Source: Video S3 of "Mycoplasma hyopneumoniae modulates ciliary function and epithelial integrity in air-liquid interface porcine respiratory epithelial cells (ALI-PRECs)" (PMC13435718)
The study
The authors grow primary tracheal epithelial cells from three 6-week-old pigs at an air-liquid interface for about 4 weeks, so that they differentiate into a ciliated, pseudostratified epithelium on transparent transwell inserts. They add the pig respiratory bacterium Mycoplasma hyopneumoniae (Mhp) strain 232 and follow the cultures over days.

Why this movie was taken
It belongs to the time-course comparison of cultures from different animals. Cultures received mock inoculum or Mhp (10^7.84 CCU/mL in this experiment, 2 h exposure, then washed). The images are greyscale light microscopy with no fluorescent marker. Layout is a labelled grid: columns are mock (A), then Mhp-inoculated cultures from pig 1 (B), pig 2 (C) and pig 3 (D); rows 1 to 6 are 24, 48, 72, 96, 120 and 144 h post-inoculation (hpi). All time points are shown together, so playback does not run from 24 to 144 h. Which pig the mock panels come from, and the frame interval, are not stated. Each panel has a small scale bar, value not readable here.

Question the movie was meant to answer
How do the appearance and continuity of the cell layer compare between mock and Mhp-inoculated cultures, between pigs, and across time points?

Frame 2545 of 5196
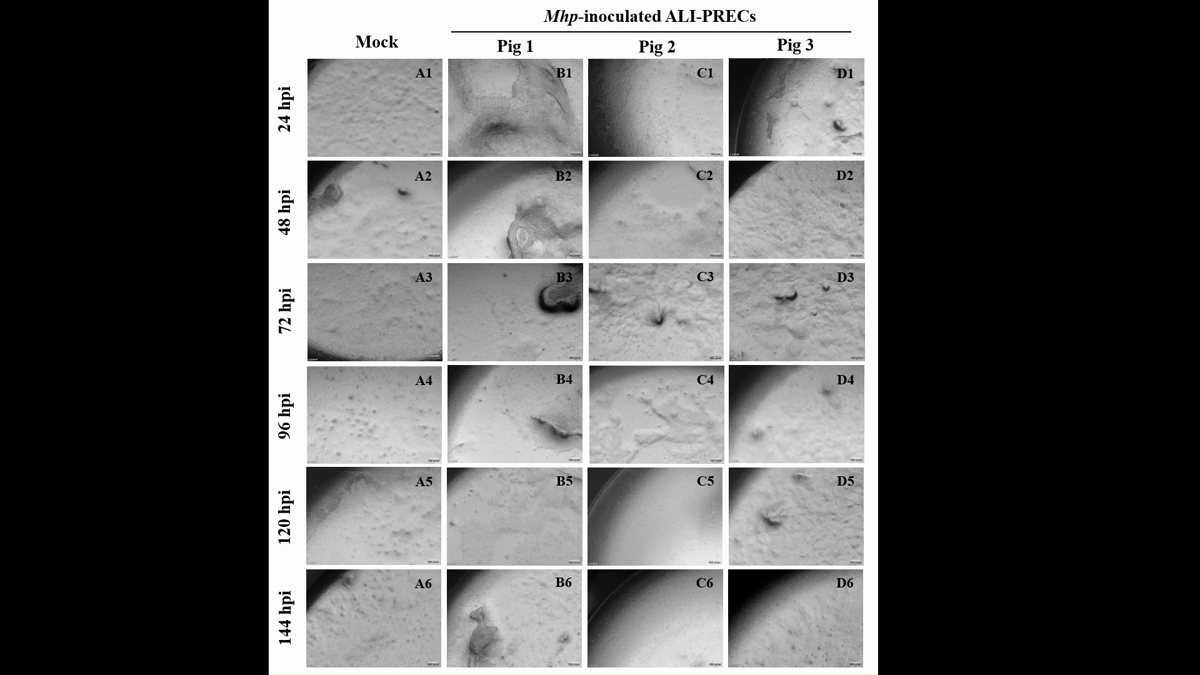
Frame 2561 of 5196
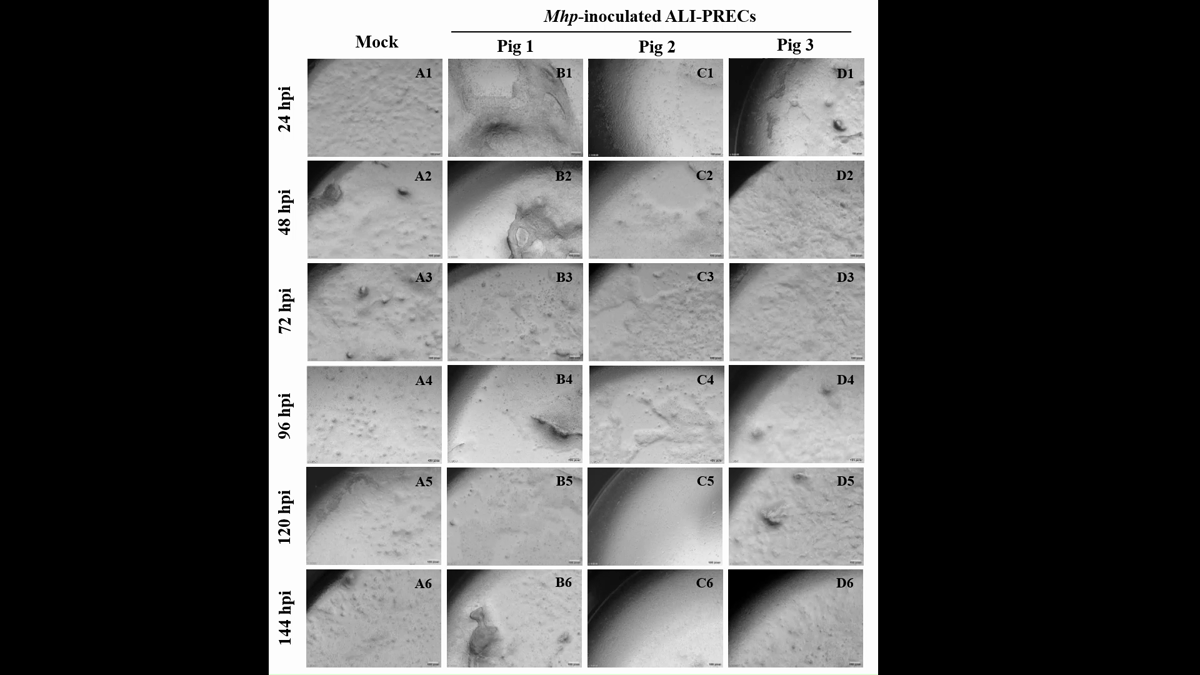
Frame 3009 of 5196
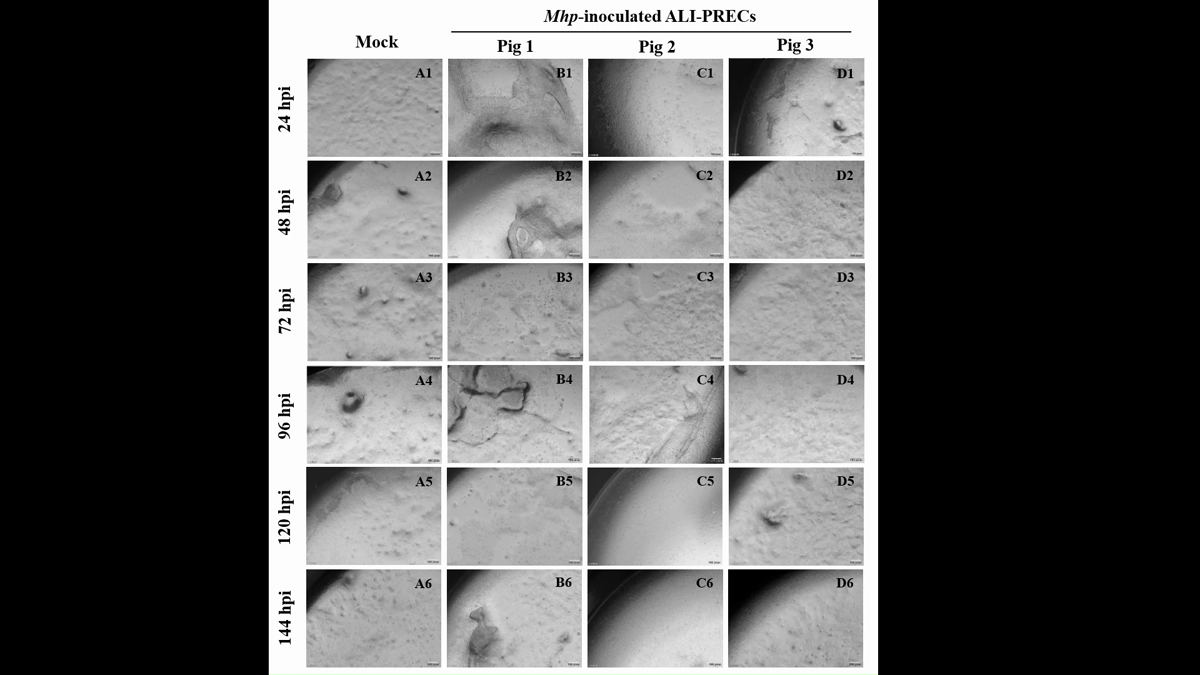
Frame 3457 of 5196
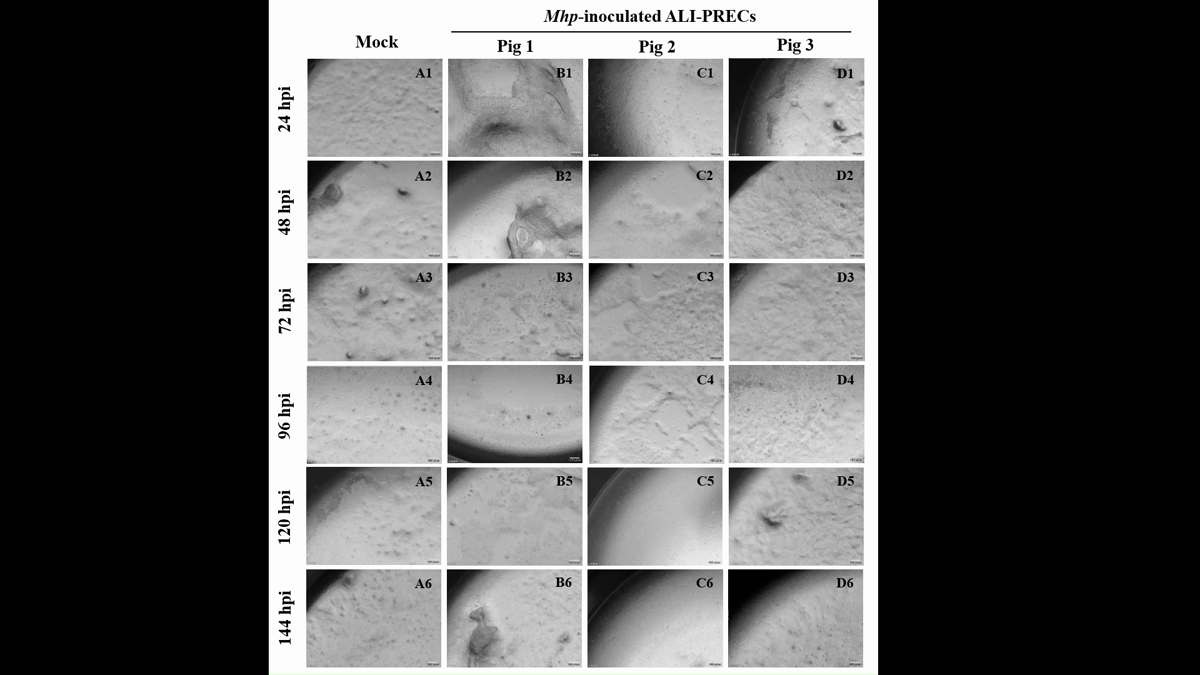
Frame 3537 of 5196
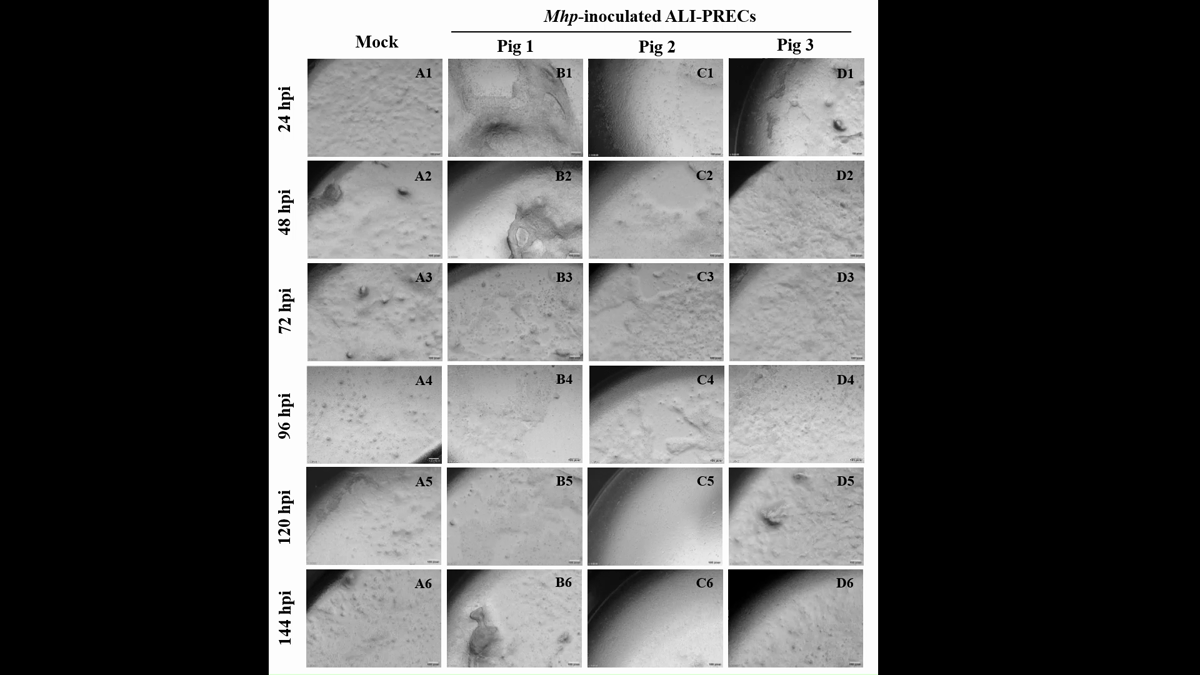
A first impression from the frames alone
Thin adherent patches with sharp margins: stranded basal cells or regrowth after delamination. Frames show flat granular patches at 72 hpi and a sharp-edged thin patch at 96 hpi (about 3342-3537), without the thick dark border of lifted tissue. The 48 hpi fields include nearly featureless ground, so cover may be greater later. It is established that basal cells anchor airway epithelium and can repair it. Inference: the luminal sheet may split from a basal layer that survives, or survivors may be spreading back. Either would mean infection does not simply strip all cells. Different fields or wells could also explain it.

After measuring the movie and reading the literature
Thin patches left behind in infected airway cultures
In a few cultures infected with a pig lung bacterium, thin sharp-edged pieces lie beside smooth, apparently bare ground; they look like leftovers of a broken cell layer, but whether they are cells of a particular kind, or regrowth, was not tested.

The tests that would decide this, basal-cell staining, a proliferation label, or one patch followed for days, cannot be run from this movie, so cause and cell type stay open.

Mycoplasma hyopneumoniae breaks up the ciliated lining of pig airway cultures. The first reader saw thin patches in Pig 1 unlike lifted, folded tissue, and asked whether they were a stranded basal layer or new growth.

At 96 h the patches are visible: 2 flat, finely granular areas in one well, with crisp outlines beside smooth ground, keeping their shape as the stage pans. The measurement is weaker than the eye. Patches were darker in 8 of 8 hand-placed pairs, without lighting correction, but texture stood out in only 3 of 8, was reversed in 2 of 8, and the main patch was no different from random mock pairs. The 72 h examples are mostly speckled groups of rounded cells, with lifted tissue in the same stretch.

Similar pieces occur in Pig 1 at 120 h, less clearly at 144 h, and in Pig 2 at 48-96 h; 0 of 5 mock and 0 of 5 Pig 3 panels showed them in four unblinded views each. Video S1 shows sharp-edged layer in 2 of 2 enlarged infected panels at 72 h, and not in its 2 mock panels at low magnification.

Each clip is a tour of a well, and inserts were fixed or lysed daily, so rows need not be the same well. My texture index of cover failed on mock. Increasing cover after 48 h is therefore untested.

Fig 4, stated to follow the same fields, cuts both ways. In the Pig 2 field, gaps beside the remaining layer are still present at 144 h, as expected for remnants. In the Pig 1 field, smoother ground becomes mottled by 96-144 h while a fold condenses: re-covering, or a change of focus. Nuclear counts in Fig S3 show no recovery in Pig 1, which speaks against replacement by division, not against flattening. Nuclei beside one 24 h gap were not clearly enlarged.

I favour, at about 60%, pieces of the torn sheet that stayed attached. The authors already describe discontinuity and speculate about basal-cell repair. Basal survival is known in influenza-infected pig cultures and chlorine-injured mouse trachea; here it is inference only. What remains new is small: one Pig 1 field that may re-cover without regaining cells. Keratin 5 staining and re-imaging one marked field at fixed focus would settle it.

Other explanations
1) Survivors flattening or spreading back (about 20%). Needs one marked patch followed over time or a proliferation label; neither is available. For: 1 of 2 infected Fig 4 fields examined closely (Pig 1) goes from rather smooth ground at 24-72 h to mottled at 96-144 h; CLDN1 rises at 96-120 h, CDH1 and CTNND1 at 120 h, pooled over three pigs. Against: the other field (Pig 2) keeps its gaps; focus may differ; the Pig 1 nuclear deficit does not shrink (about 2,300-2,800 at 72 h and 3,250-3,500 at 144 h, read off the plot, 4 fields each).
2) Split between luminal sheet and surviving basal layer (about 10%). Needs keratin 5 or p63 staining and a section; not available. Known after other injuries. Against: no flap is seen leaving a patch of matching shape; in Video S4 (24 hpi, one field) nuclei on the sparse side are not clearly larger, median 83 vs 74 square micrometres, 9 vs 23 nuclei, crude segmentation.
3) Mucus, debris or resettled fragments (about 7%): possible for B3 speckles; closed outlines in B4 argue against it.
4) Focus, lighting or compression (about 3%): an outline that moves with the sample argues against it.

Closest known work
Nearest: PMC13435718 (source, opened): same cultures, reports discontinuity and speculates on basal-cell repair. What is left as new is only that flat, sharp-edged pieces are visible in Pig 1 and Pig 2 wells, and an undiscussed change of ground in one Pig 1 field of Fig 4. PMC5177954 (opened, passages): influenza-infected porcine airway cultures lose ciliated cells and about 50% thickness by 8 days, stay confluent, and the remaining cells are attributed to basal cells starting to differentiate; differs in pathogen and in lacking sharp-edged gaps in the passages read. PMC3544626 (opened, passages): mouse trachea after chlorine, basal cells survive as thin squamous cover beside denuded areas and repopulate; marker-tested, different species and injury. PMC13081715 (opened, keyword passages): porcine airway cultures with other bacteria; nothing relevant returned. PMC9102684 (abstract only): review of basal stem cells after injury.

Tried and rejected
Smooth-area fraction by local texture in all 24 panels: rejected, mock fields out of focus score as smooth. Paired texture ratio against random mock pairs: came out against a texture difference, 3 of 8 pairs above 1.7 and 2 of 8 below 1. Frame shift in B4: only stage panning, so growth within a clip is not testable. Nuclear size in Video S4: no clear difference, 9 vs 23 nuclei. Gap area in Fig 4 could not be measured because figure files are not in the sandbox; compared by eye. Three searches on infection, basal-cell survival and repair showed no Mhp paper on this beyond the source; that is not proof of absence.

